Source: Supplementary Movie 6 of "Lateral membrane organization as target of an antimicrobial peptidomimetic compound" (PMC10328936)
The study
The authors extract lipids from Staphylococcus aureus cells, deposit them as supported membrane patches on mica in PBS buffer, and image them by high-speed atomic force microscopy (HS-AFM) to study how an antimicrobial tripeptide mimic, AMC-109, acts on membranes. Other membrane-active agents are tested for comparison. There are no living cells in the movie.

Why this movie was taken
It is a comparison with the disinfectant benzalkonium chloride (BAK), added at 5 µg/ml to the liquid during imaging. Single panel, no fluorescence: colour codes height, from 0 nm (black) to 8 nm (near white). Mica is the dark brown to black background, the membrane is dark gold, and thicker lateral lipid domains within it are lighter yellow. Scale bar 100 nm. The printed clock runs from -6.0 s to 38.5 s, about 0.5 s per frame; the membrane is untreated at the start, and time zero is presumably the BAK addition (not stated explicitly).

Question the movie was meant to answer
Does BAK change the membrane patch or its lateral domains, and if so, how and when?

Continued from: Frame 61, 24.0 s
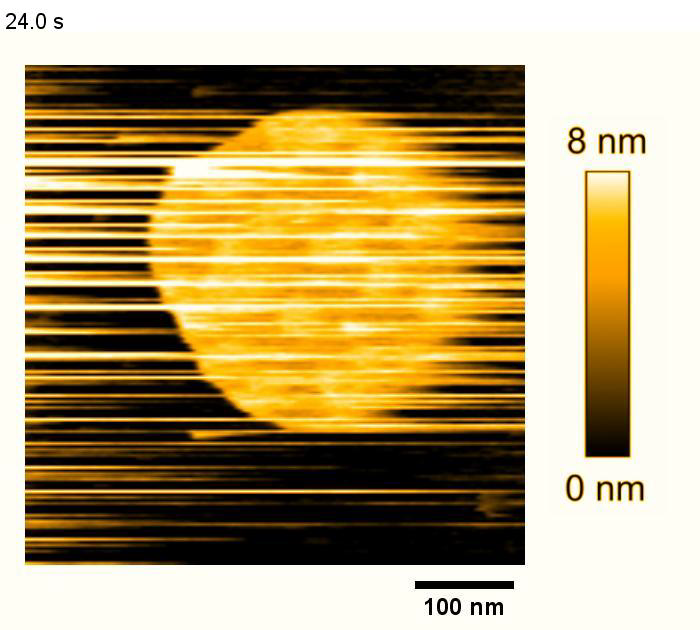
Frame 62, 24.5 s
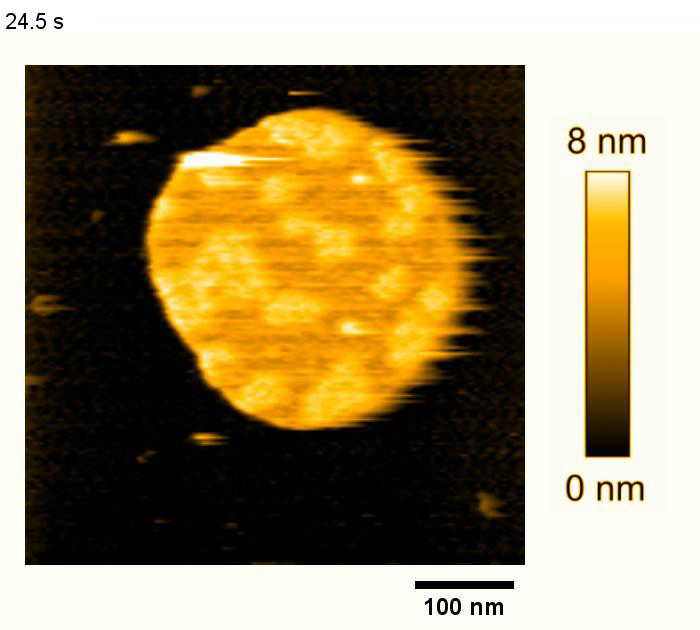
The bilayer is still phase-separated 24.5 s after time zero, so the fading of the domains at 23.5-24.0 s was hidden contrast, not BAK mixing the lipids. Once the scan-line noise clears, thick domains again stand about 2 nm above the thin phase and cover just under half of the patch, as before treatment. Redissolving and regrowing all of them within 0.5 s would be far less likely than recovered tracking. This fails the test set at 24.0 s and removes most of the support for mixing.

Many domains are 30-50 nm across. Several others gather into a patchy cluster of roughly 70-90 nm beside the sharply tracked flank, with thin phase still visible between them. A similar flank cluster formed at 3-4 s, so this is probably ordinary contact and incomplete fusion.

The flattened edge, rim deposit and two raised spots hold their places to within a few nanometres, and no holes appear. BAK may be inserted, but the bilayer and its lateral order tolerate it so far.

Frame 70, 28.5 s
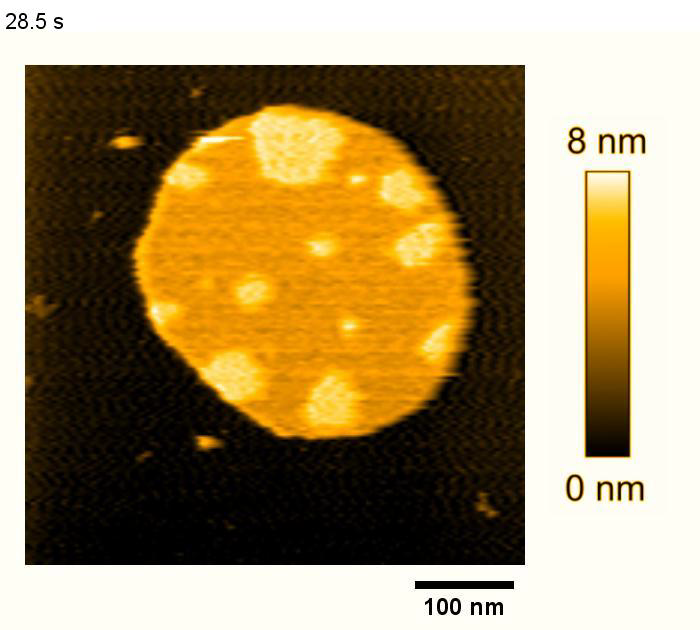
The thick lipid phase is now being lost from the patch, the strongest candidate yet for a BAK effect. The flank cluster breaks into separate domains by 26.0–26.5 s. After 27.0 s interior domains shrink or fade, leaving two small remnants of about 20–30 nm in a broad thin phase. The upper-rim domain meanwhile grows to roughly 90 nm, so some thick lipid has coarsened by fusion or exchange through the thin phase. This does not make up for the losses: thick area falls by about a third from 24.5 s, to under 30% of the patch, so much of it has probably mixed into the thin phase.

The bilayer spreads as well, by about 8% in area. The flank and upper shoulder that had retracted fill out again by some 15–30 nm, carrying the high deposit back up the rim, and the lowest rim advances about 10 nm while two raised spots stay fixed. The step between the phases widens from a little over 2 nm to about 2.5 nm, suggesting that the thin phase is thinning. BAK insertion, or thick lipid relaxing into thinner packing, would act this way. Sharper tracking crispens the boundaries but cannot explain vanished domains. No holes appear. My 24.5 s conclusion that lateral order tolerates BAK now looks premature.

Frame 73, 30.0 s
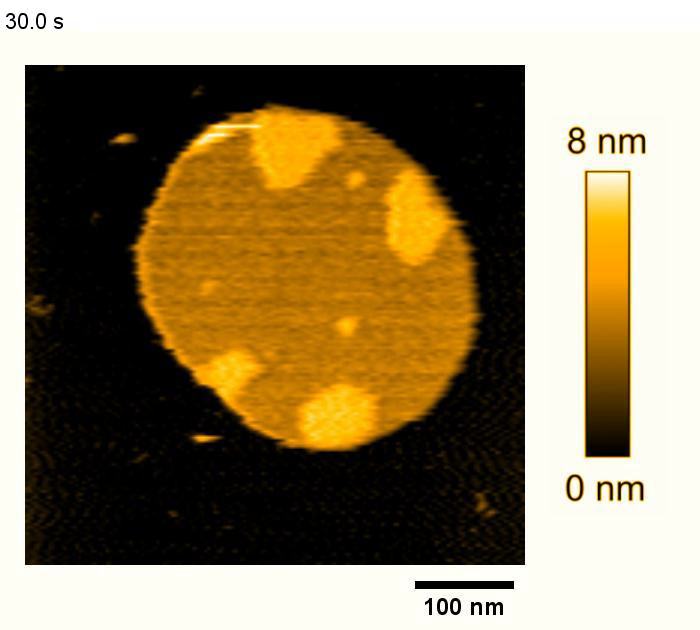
The thick lipid phase is gathering into a few large domains at the rim while more of it dissolves into the thin phase. At 28.5 s two neighbours lie apart on the trailing flank; by 29.0 s a neck joins them, and by 29.5 s they form one oval about 90 nm long. Small interior and rim domains shrink and vanish by 29.5 s, and only the lowest domain clearly gains, widening from about 60 to 80 nm, mostly by 30.0 s. This suggests fusion plus a little ripening, in which small domains feed a larger one by lipid exchange through the thin phase.

Coarsening alone would keep the amount of thick lipid constant, but total thick area drops by about a third in these 1.5 s, and even the large upper domain loses area. The dissolution that began before 28.5 s therefore continues, as expected if BAK loosens the packing that kept the phases apart.

The step between phases reaches about 2.7 nm, mainly because the thin phase sits lower. BAK may enter the thin phase more readily, thinning it first, though this is a guess. The lowest rim advances another 10 nm or so while the pinned spots stay fixed, consistent with BAK adding area or the bilayer thinning. No holes appear.

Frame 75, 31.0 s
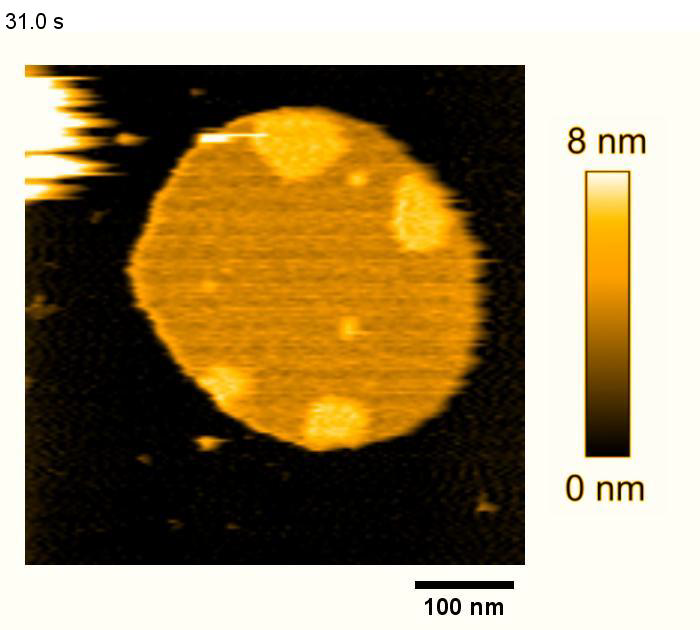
The thick phase keeps shrinking, now in its largest domains, as its lipids dissolve into the thin phase. The domain on the trailing flank shortens from about 95 to 77 nm and the lowest one narrows from about 80 to 65 nm, while the other two also lose area and no new domain appears. With the small domains already gone, no other domain takes up this lipid, so ripening cannot explain the loss. BAK may be inserting and loosening the packing that kept the phases apart.

Both flanks move outward by 5–10 nm while the pinned spots stay put, consistent with thick lipid relaxing into a thinner, wider bilayer, with or without added BAK. The thin phase reads higher than at 30.0 s, but so does the mica, and the step between phases, which does not depend on the baseline, stays at about 2.6–2.7 nm. No holes appear.

A mass above 8 nm appears over mica by 30.5 s, separate from the patch. It may be an unruptured vesicle, another loosely held lipid or BAK-containing aggregate, or contamination, so it does not show lipid loss here.

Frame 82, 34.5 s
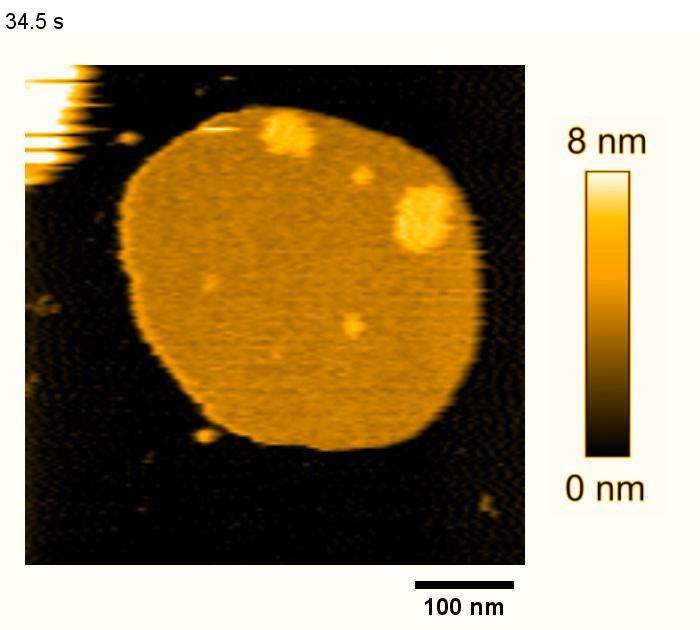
The thick phase is dissolving domain by domain while the bilayer spreads. The smallest domain detaches from the lower flank, shrinks and is gone by 32.0 s. The lowest narrows in place and is gone by 33.0 s, and the upper one falls from about 90 to 50 nm. The trailing-flank domain swells briefly at 32.5 s but ends slightly smaller, so the lost lipid has not ripened into the survivors. These keep a step approaching 3 nm, suggesting lipid leaves at their boundaries rather than whole domains thinning together.

The patch gains roughly a tenth in area, mainly at the upper shoulders, while the pinned spots stay within about 5 nm. Spreading the lost thick lipid at the thin-phase height would supply about 6%, and slight further thinning of the thin phase could supply the rest. The spread is therefore what a bilayer would do if BAK loosened its packing; it does not by itself require much added material. The spots outlast the domains, so they are not thick-phase remnants. No holes appear.

From 32.0 to 33.5 s a flat sheet at the patch's height shows beside the neighbouring tall mass, which then covers it again. The mass probably sits on or beside another bilayer patch, as an unruptured vesicle might.

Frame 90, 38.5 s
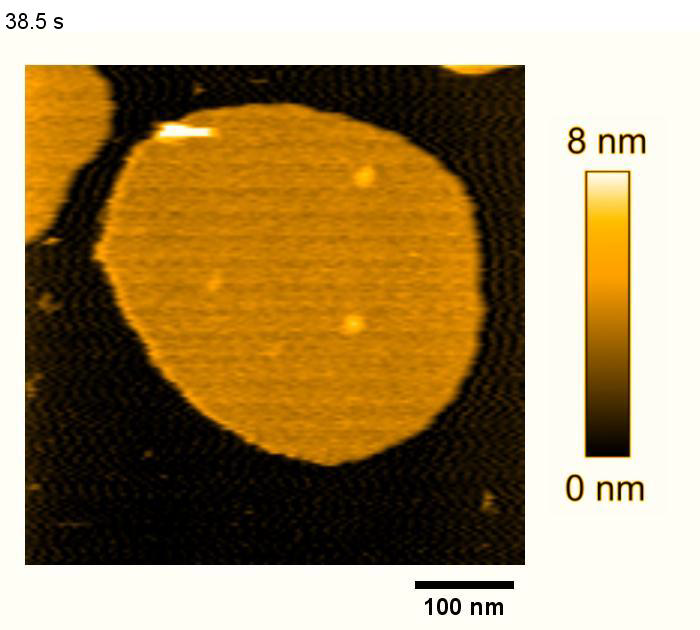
The last thick domains dissolve, leaving the bilayer in a single phase that is intact and without visible holes. The upper domain narrows and is gone by 35.5 s. The trailing-flank domain shrinks to about 45-50 nm by 37.0 s and is gone by 38.0 s, faster at the end, as expected when a small domain's curved boundary favours dissolution. BAK has probably loosened packing enough to make the phases miscible; untreated domains in a companion movie keep their size for about 17 s, and BAK is independently reported to dissolve such domains (PMC11440642). The pinned spots remain.

The patch still spreads unevenly, by 25-30 nm at one flank and 15 nm at its lowest rim. Particles at its lower flank and upper shoulder disappear as the rim reaches them, so absorbed lipid may add a little area.

The neighbouring tall mass is gone by 37.0 s, leaving a sheet at the patch's height that then extends about 50 nm across mica, and the edge of another sheet enters the field by 38.0 s. Because such a sheet already lay beside the mass at 32.0–33.5 s, this is probably a neighbouring patch that is also spreading. The mass was probably a vesicle that opened into it or was swept away. BAK thus appears to abolish lateral order without solubilising the membrane.

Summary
The membrane is a fluid bilayer of *S. aureus* lipids, in which lipids that pack more tightly form mobile domains about 2 nm thicker than the surrounding phase and covering a little under half of the patch. Line tension at this step probably keeps the domains compact. They already touch and separate before treatment (-6.0 to -2.0 s). The handling disturbance makes the membrane unreadable from -0.5 to 2.5 s, but it returns at 3.0 s intact and phase-separated. Until about 24.5 s the domains keep fluctuating without net loss, and the edge reshapes and then stalls, as the edge of an untreated patch can also do. From about 25.5 s the thick phase shrinks continuously. Until about 30 s part of it also gathers into a few large domains by fusion and some lipid exchange; afterwards these dissolve one by one, and the last is gone by 38.0 s. Meanwhile the patch spreads, ending roughly a third larger in area than at 24.5 s, in one thinner phase with no visible holes. BAK has probably entered the bilayer and loosened its packing until the two phases became miscible.

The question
Yes: the lateral domains disappear and the patch spreads, but the bilayer is neither visibly perforated nor solubilised. Frames at -6.0, 6.5 and 24.5 s show that the domains persist, so there is no lasting response for about 25 s. From 24.5 to 28.5 s about a third of the thick area is lost while the patch begins to spread; by 30 s more than half is gone and the rest is coarsened into four rim domains; 31 to 38 s completes the dissolution, and 38.5 s shows the uniform end state. Spreading therefore accompanies dissolution from the start and continues to the end. The movie shows the sequence clearly but answers the causal question only partly: time zero is presumed to be the addition and one patch is followed. The study's untreated movie shows stable domains, but for only about 17 s, shorter than the delay here. Clipped mica limits absolute thickness, and the first seconds are unreadable. The order of events fits BAK as the cause, and BAK is independently reported to dissolve such domains (PMC11440642).

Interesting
First, the domains resist for about 25 s, then vanish within roughly 13 s. BAK may have to accumulate to a threshold before the phases mix, or mixing through the bath may be slow. I am moderately confident of the delay but not of its cause; varying BAK dose under controlled flow would separate the two.

Second, the thin phase reads about 0.8 nm lower at the end than before 25 s when frames with similar mica levels are compared, and its step to the surviving domains widens from a little over 2 to nearly 3 nm, a change that does not depend on the baseline. Losing the thick domains and thinning the rest would together account for the whole area gain, so apparent volume is roughly conserved. BAK's single chain could loosen and thin the bilayer without adding much volume. Spreading is not automatic when domains dissolve: ethanol dissolves them without it (PMC11440642). I have moderate confidence, because tracking also sharpened; calibrated height profiles with unclipped mica would test it.

Third, a tall mass beside the patch is gone by 37.0 s, leaving domain-free bilayer that keeps spreading, and a second sheet enters the field by 38.0 s. A bilayer sheet already lay beside the mass at 32.0–33.5 s, so neighbouring patches are probably spreading too, and the mass may be a vesicle that opened or was swept away. Confidence is low for vesicle opening; a wider field with and without BAK would test it.

